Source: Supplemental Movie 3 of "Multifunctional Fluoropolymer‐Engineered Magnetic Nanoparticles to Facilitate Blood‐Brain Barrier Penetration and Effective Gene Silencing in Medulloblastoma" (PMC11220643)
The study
The authors coat iron oxide nanoparticles of about 3 nm with different polymers, two fluorinated (FNP1, FNP2) and one non-fluorinated control (NFNP), load them with siRNA, and compare them in cultured cells and in mice.

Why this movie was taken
It is one of three live recordings, one per nanoparticle type. This one is the NFNP condition. Cells were given NFNP complexed with siRNA carrying the dye Alexa Fluor 647 (siRNA is shown in red in the paper's figures). The methods describe time-lapse imaging on an Operetta high-content system of HCM3 (human microglia) and hCMEC/D3 (human brain endothelial) cells, with images every 30 min over 15 h; which line is shown is not stated, HCM3 being more likely from the text. Single panel, no printed clock or scale bar. The whole picture is a grey transmitted-light-like view with a reddish tint on cell edges and insides; whether any of this red is siRNA signal is not stated.

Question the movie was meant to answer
Where is the labelled siRNA relative to the cells over time when NFNP is the carrier?

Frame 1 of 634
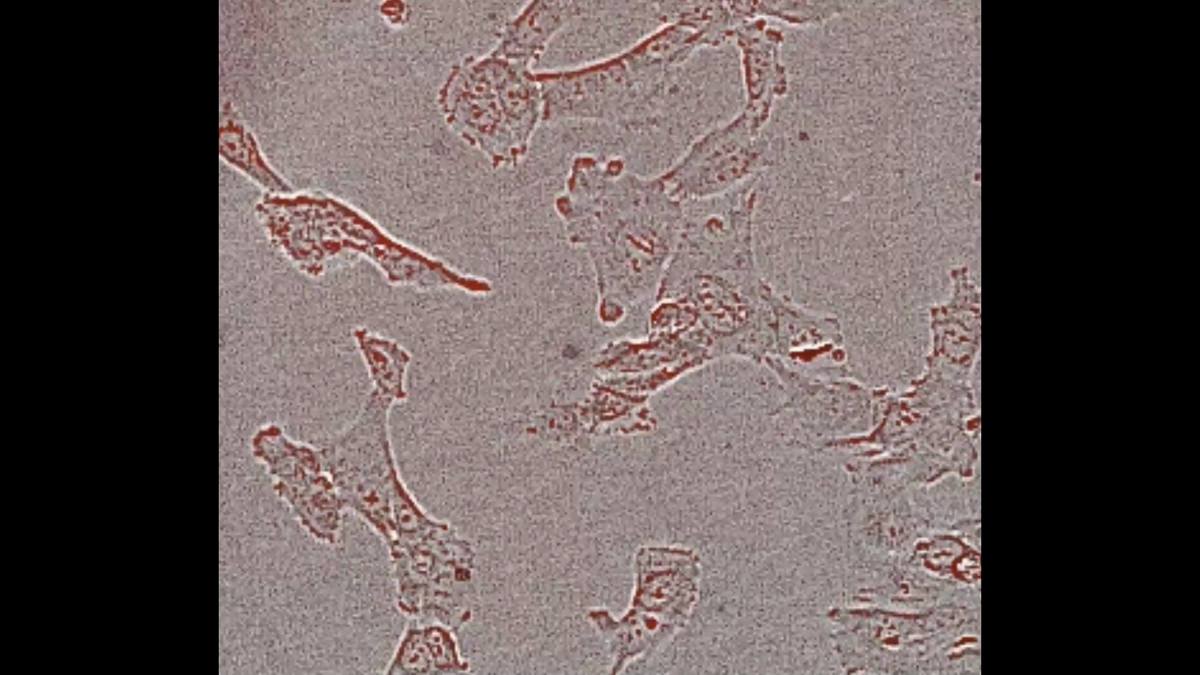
These are adherent human brain-derived cells, probably HCM3 microglia though possibly hCMEC/D3 endothelium, exposed to siRNA on a non-fluorinated nanoparticle. Carriers of this kind generally bind the cell surface and are taken up by endocytosis, and their cargo moves through endosomes toward lysosomes. Only siRNA that escapes into the cytosol can load into RISC and silence its target, so escape is usually the bottleneck. NFNP tests how far the carrier gets without fluorinated groups, which in other delivery systems can aid membrane crossing and escape. Single 3 nm particles cannot be resolved; at best, labelled siRNA would show as clusters or cargo-filled vesicles.

At the start the cells look attached and mostly well spread. They are sparse, with bare substrate between groups, and several touch through tapering processes. The central cell is thin and flat, with rounded knobs along its margin that are probably ruffles or small blebs, while neighbours are elongated or thicker and full of granules. These granules could be ordinary vesicles, mitochondria or nucleoli. The tint follows margins and organelles in nearly every cell, as refractile contrast would, so it cannot be read as siRNA. Uptake is therefore undetermined here, and one frame cannot show motility.

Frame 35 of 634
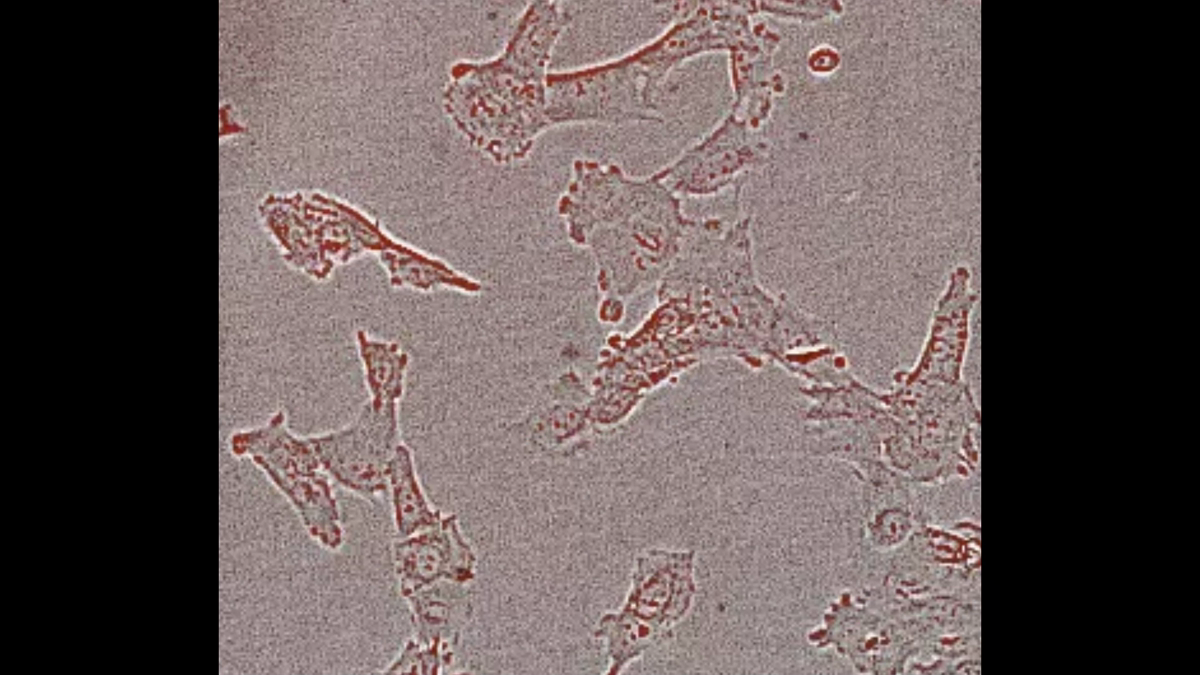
The cells are alive and remodelling their actin cytoskeleton, extending some edges while pulling back others, as adherent migrating cells do. Away from the central group, one cell has withdrawn the process that joined it to its elongated neighbour, and the culture continues beyond it. In the lower-left group, a cell has pushed its narrow tip outward, and in the right-hand group a cell has drawn up into a thick, column-like protrusion. Actin polymerisation probably drives the advances, and myosin contraction with adhesion release the withdrawals.

The thin central cell hardly moves. Its marginal knobs are rearranged into smaller beads, favouring dynamic ruffles or blebs over fixed deposits, while the bar-like bodies inside its oval nuclear outline persist and are probably nucleoli. The granular cells below it have shifted and repacked their contents.

No distinct siRNA signal accumulates: the tint still follows edges and organelles. NFNP binding and uptake therefore remain undetermined, and this motility may be normal behaviour rather than a response to the carrier.

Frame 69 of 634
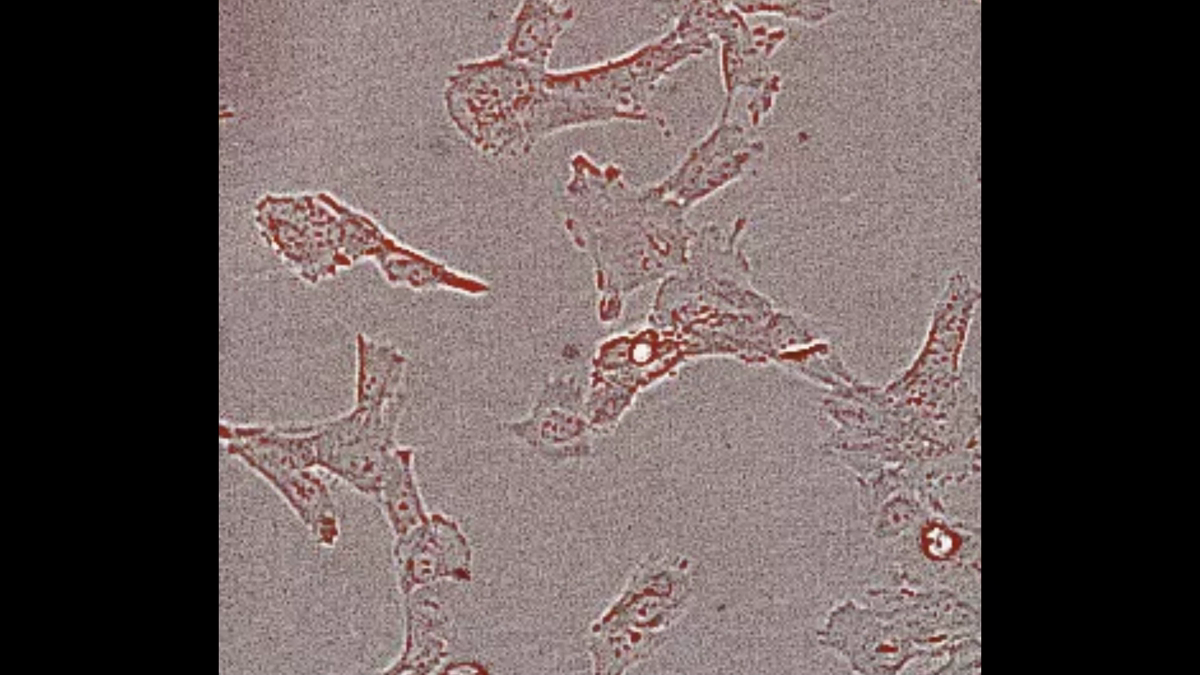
The cells keep reshaping their edges while staying attached. The central cell has lost most of the beads along its outer margin and now carries thicker folds at one corner, as if ruffling has become concentrated there. Its nucleolus-like bars and the knob on its tail persist. The lower-left cell pushes its narrow tip farther out, while the lone cell at the bottom draws in its broad front and becomes slimmer, probably through local actin assembly balanced by myosin contraction.

A new round, highly refractile body appears over the granular cell below the central cell. In the right-hand group a ring-like body already present in both earlier images has become rounder and brighter-centred, so it is not a sudden arrival. They could be large fluid-filled vacuoles, rounded cell fragments or dying cells, or loose bodies resting on top; an isolated one above the culture has gone, so drifting is plausible. Their bright centres suggest refraction rather than siRNA. Neither NFNP uptake nor toxicity can be inferred, since most cells remain spread.

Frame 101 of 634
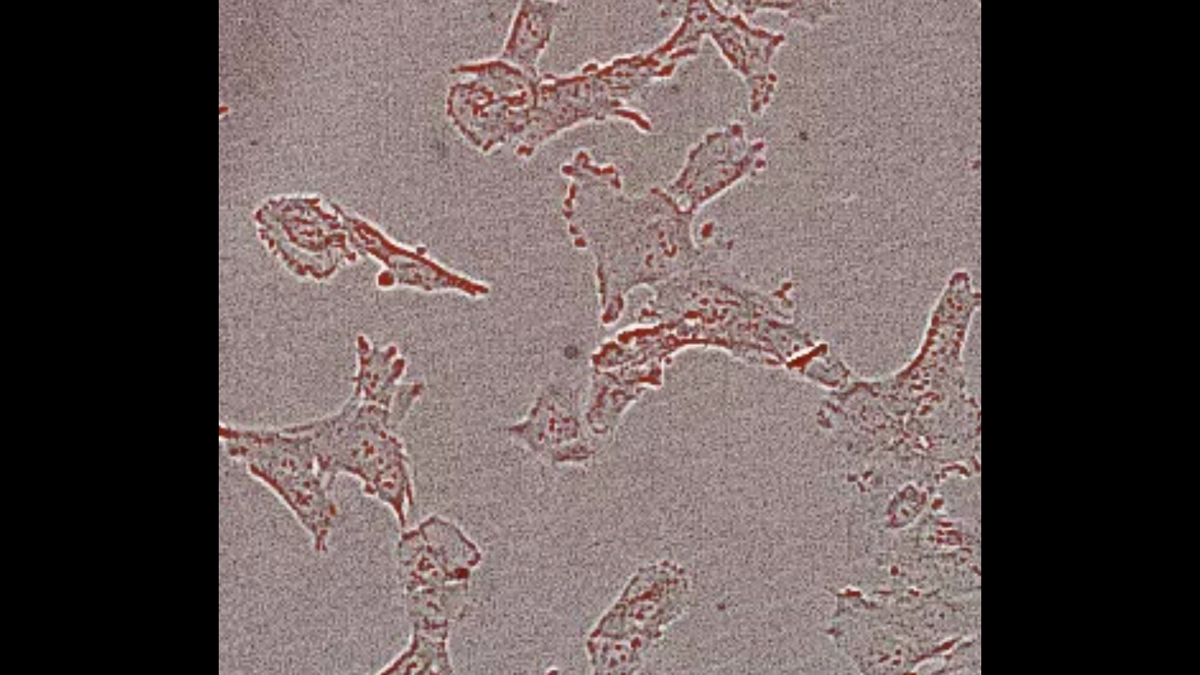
Cell contacts are turning over as the cells pull back some processes and rebuild others. The cell attached to the upper corner of the thin central cell has lost its link to the group above. Its far end is now blunt and knobbed, and the upper neighbour ends separately in a granular tip. Actomyosin contraction and adhesion release probably drove this, with the knobs being small blebs or retraction remnants. In the lower-left group, the upward column has split into several finger-like projections, suggesting locally renewed actin assembly.

The central cell again carries beads along its outer margin, so the earlier concentration of ruffling at one corner was temporary. Its nucleolus-like bars persist.

Both round refractile bodies have gone, and the granular cell beneath one remains spread. That favours loose bodies or transient vacuoles over dying attached cells. The tint still follows refractile edges and granules, so the siRNA's location, inside or outside the cells, remains unresolved.

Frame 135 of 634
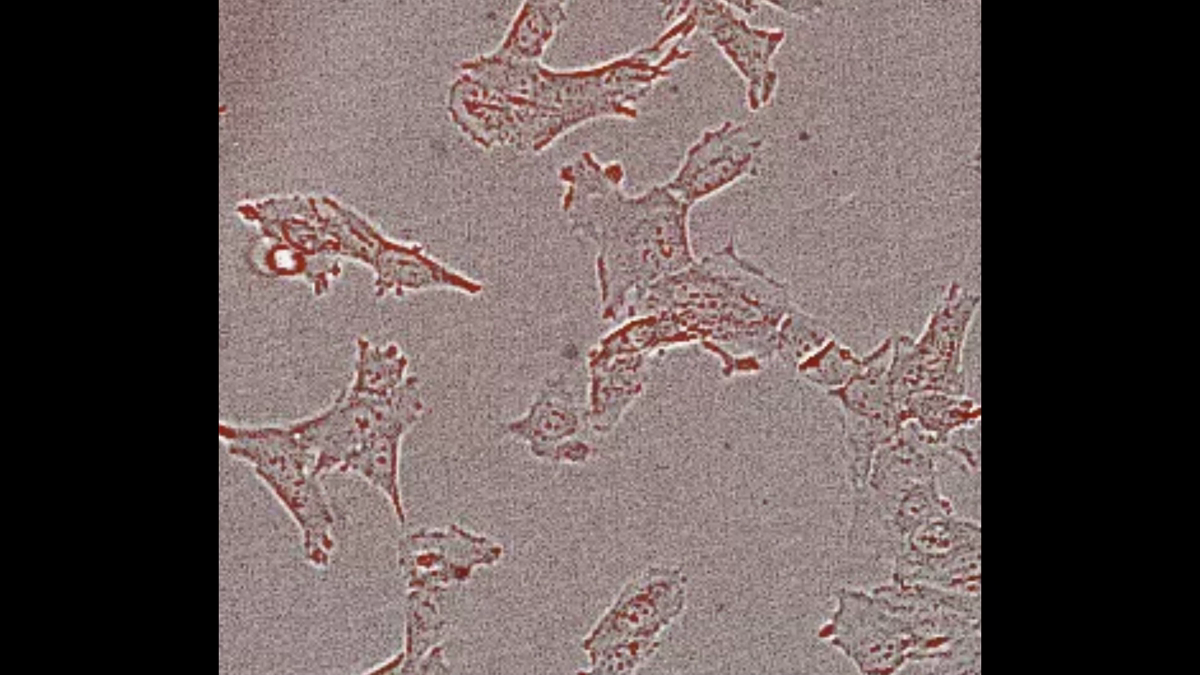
The cells are redistributing their protrusions, with some edges thinning into sheets while others gather into blunt processes. The granular cell below the central one has spread a thin, pointed veil along its upper margin and sent a club-ended process from the opposite side. The veil is probably an actin-driven lamellipodium; the club could be a young protrusion or a retracting remnant. The central cell has lost the beads along most of its outer margin, and thick knobs again cluster at its upper corner, so ruffling there seems to recur. Its tail knob has shrunk, and its nucleolus-like bodies remain visible but less bar-like.

In the pair at the outer edge, the rounded cell has drawn in its scalloped border and pushed out a pointed tip. A bright-centred round body now sits at its lower edge, possibly a large bleb, a vacuole or a loose cell. It is not evidence of siRNA or of NFNP toxicity: the pair stays attached, and no distinct cargo signal has emerged.

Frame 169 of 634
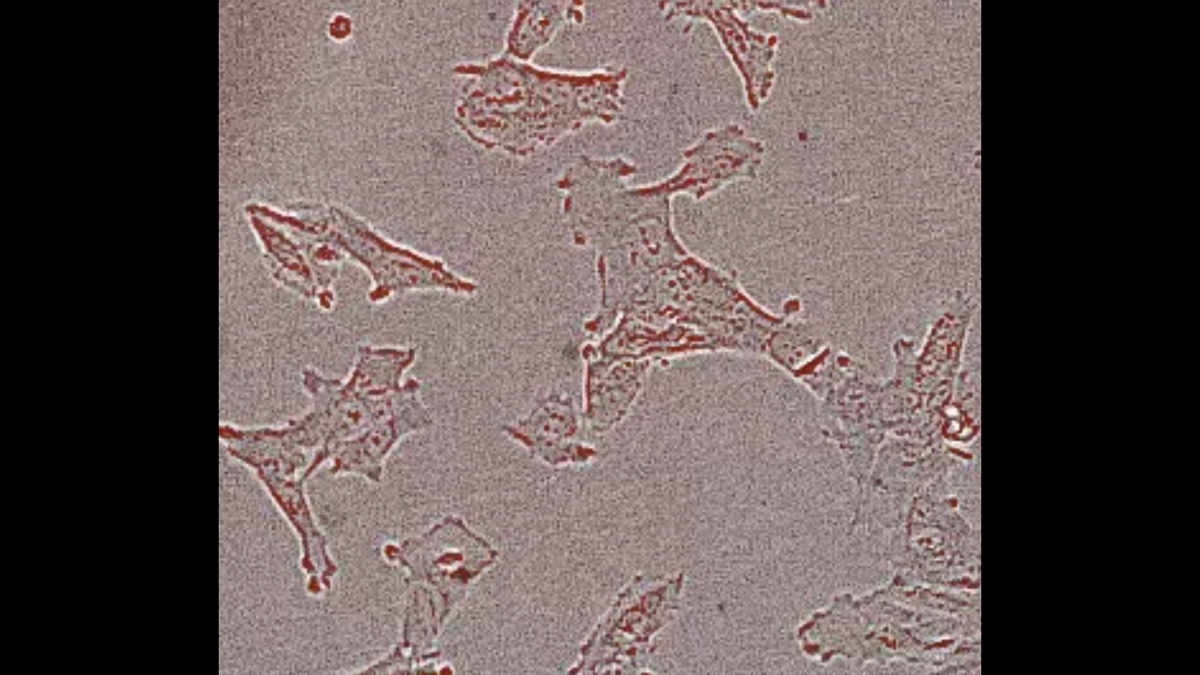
The cells have shifted toward retraction and tension, most clearly in the granular cell below the central one. Its thin upper veil has given way to a smooth, thick, inward-curving margin that runs on from the central cell's edge, and its club-ended process is gone. Free edges pulled taut between adhesions typically take this curve, so actomyosin contraction probably outweighs protrusion here. The club now looks like a short-lived or retracting process rather than a lasting advance.

The large upper cell has likewise withdrawn its long arm, ending in a blunt, ragged front. Retraction is not universal: in the lower-left group one cell has lost its pointed tail but spread into a many-cornered shape, while the narrow tip beside it has lengthened.

The round body on the outer pair has gone and both cells remain attached, again favouring a loose body or transient bleb or vacuole. Similar bodies appear elsewhere, but none identifies siRNA, so NFNP uptake stays unresolved.

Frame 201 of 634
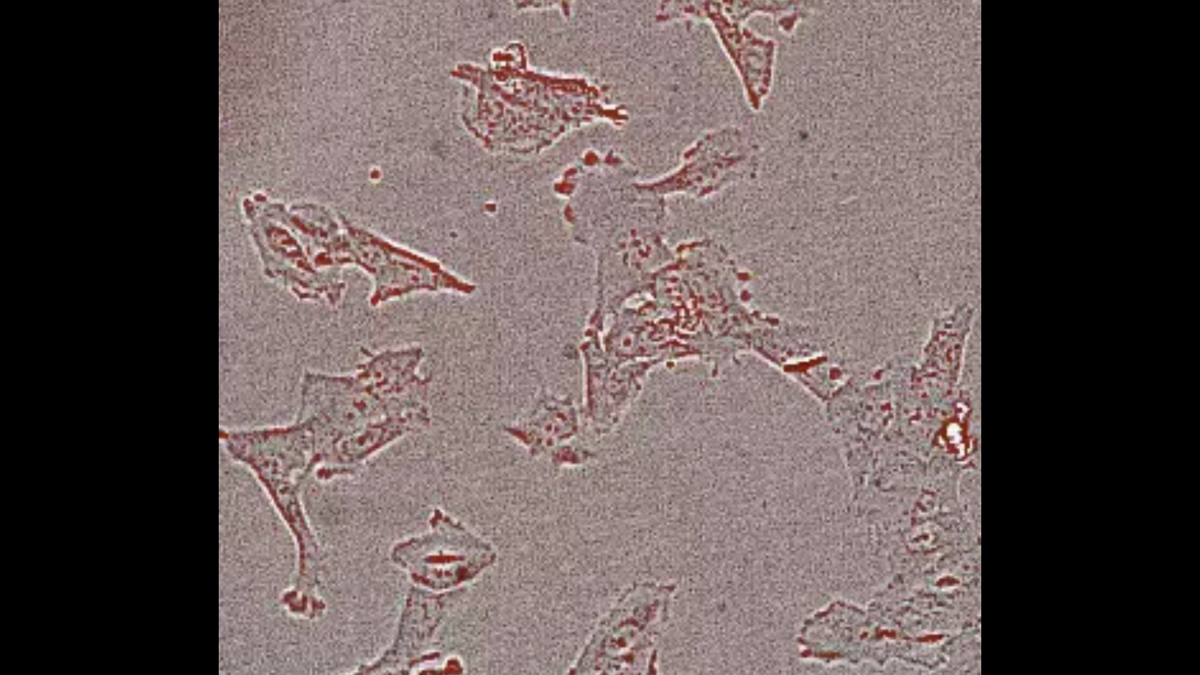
The tension in the granular cell below the central one has relaxed and protrusion has resumed. Its smooth, inward-curving upper margin now bulges outward as a thin, uneven edge studded with knobs, and its granules are packed around its middle. A local drop in actomyosin pull, or loss of an anchoring adhesion, followed by new actin-driven spreading would explain this; the taut edge was therefore a passing state. Ruffles or blebs have also enlarged around the upper corner of the central cell, whose nucleolus-like bodies persist.

The large upper cell has lost contact with the neighbour above it, leaving a refractile loop at the old junction, probably a retraction remnant or bleb. In the lower-left group, the many-cornered cell has smoothed its outline, while the long process beside it has thinned to a stalk with a knobbed end.

A compact body in the right-hand group stays in place and is now brighter inside, so a rounded or dying cell is possible, as is debris. No separable siRNA signal appears, leaving NFNP uptake unresolved.

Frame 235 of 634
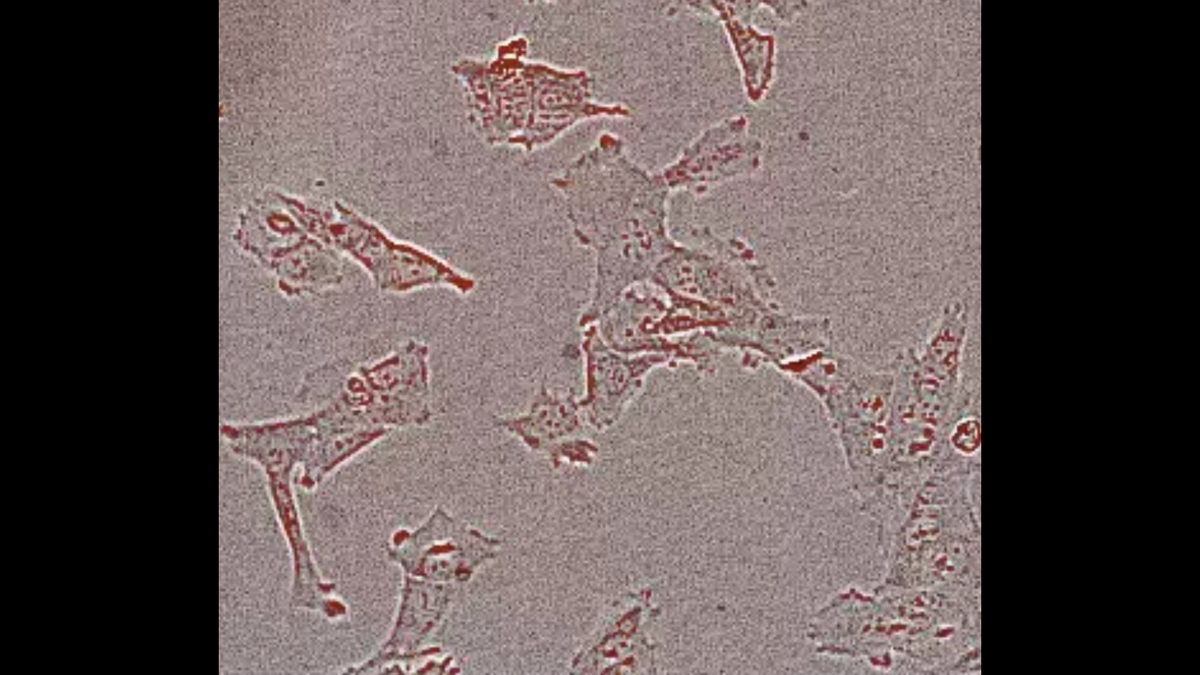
The thin central cell has turned its knobbed corner into a spreading sheet. The cluster of large beads has mostly gone, and the flat margin now reaches farther outward between two corners, one tipped by a single knob. Membrane held in ruffles or blebs was probably drawn into an actin-driven lamellipodium, with new adhesions anchoring the corners. Its attached neighbour has broadened, joined through a taut, curved edge.

Below, the tangled granular mass has opened into a smooth-rimmed rounded body beside a flatter area with its own nucleus-like outline. The "granular cell" of earlier notes is therefore probably at least two overlapping cells.

The large upper cell has collapsed its loop into a dense knot and narrowed its blunt front to a spike, consistent with continued retraction.

The compact body in the right-hand group has become a smaller, duller-centred ring, so its nature is still open. Two loose particles have left the bare substrate. Dark spots in cells could be nucleoli or vesicles; none identifies siRNA, leaving NFNP uptake unresolved.

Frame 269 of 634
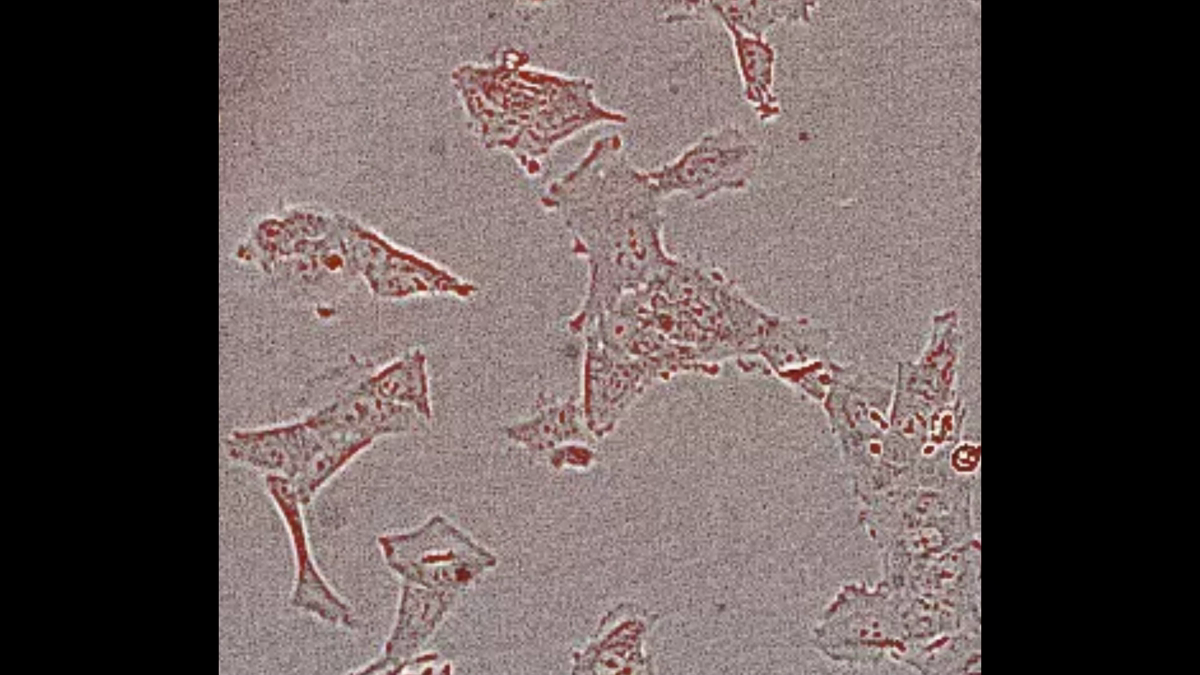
The overlapping cells below the central one have relaxed from a folded, partly rounded state into a flatter, granule-rich mass. The smooth rim and long internal folds are gone, and granules now fill the area where they lay. Renewed adhesion and spreading probably flattened the bulge, though one cell sliding over another would look similar. The boundaries between these cells are no longer clear, so their number remains uncertain. The granules could be redistributed organelles or endosomes, and do not establish siRNA uptake.

The central cell has gathered its sheet's front into a thick ridge between its two corners, probably an actin-rich ruffle or folded margin. The large upper cell has extended a knob-tipped process toward it, narrowing the gap without clear contact, and its dense knot has opened into a small ring. In the lower-left group, the stalk's knobbed end has spread into a small fan, showing that blunt ends can resume protrusion. NFNP cargo remains unresolved.

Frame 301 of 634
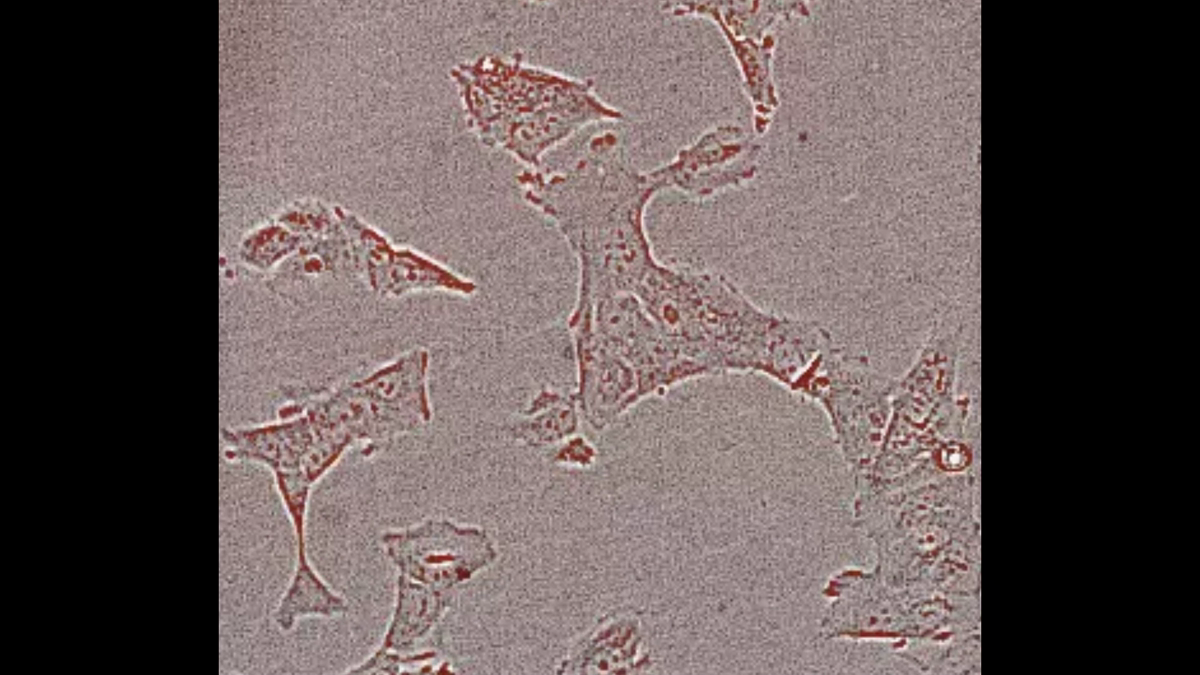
The overlapping cells below the central one have spread flatter and come under tension together. Their central heap of granules has dispersed, and a bright seam now separates two areas, supporting the view that at least two cells lie here. Their lower margin has lost most of its knobs and become a smooth arc, while the central cell's edge toward its attached neighbour has curved inward more deeply. Actomyosin pull between strong adhesions probably shapes both edges, so spreading and contraction are working together.

The central cell's thick front ridge has broken into separate knobs, with thin membrane reaching almost to the upper cell. Contact is likely but not certain. This favours a transient ruffle over a fixed fold. In the lower-left group, the stalk has thinned further as its foot broadened into a triangle, as expected when a newly anchored end is stretched.

The dispersed granules could include endosomes, but they are dark and refractile. In the companion recording with the fluorinated carrier FNP1, bright clusters already crowd the cells by the same image number. Nothing comparable has built up here, so an NFNP uptake as strong as FNP1's is unlikely, although weaker uptake cannot be excluded.

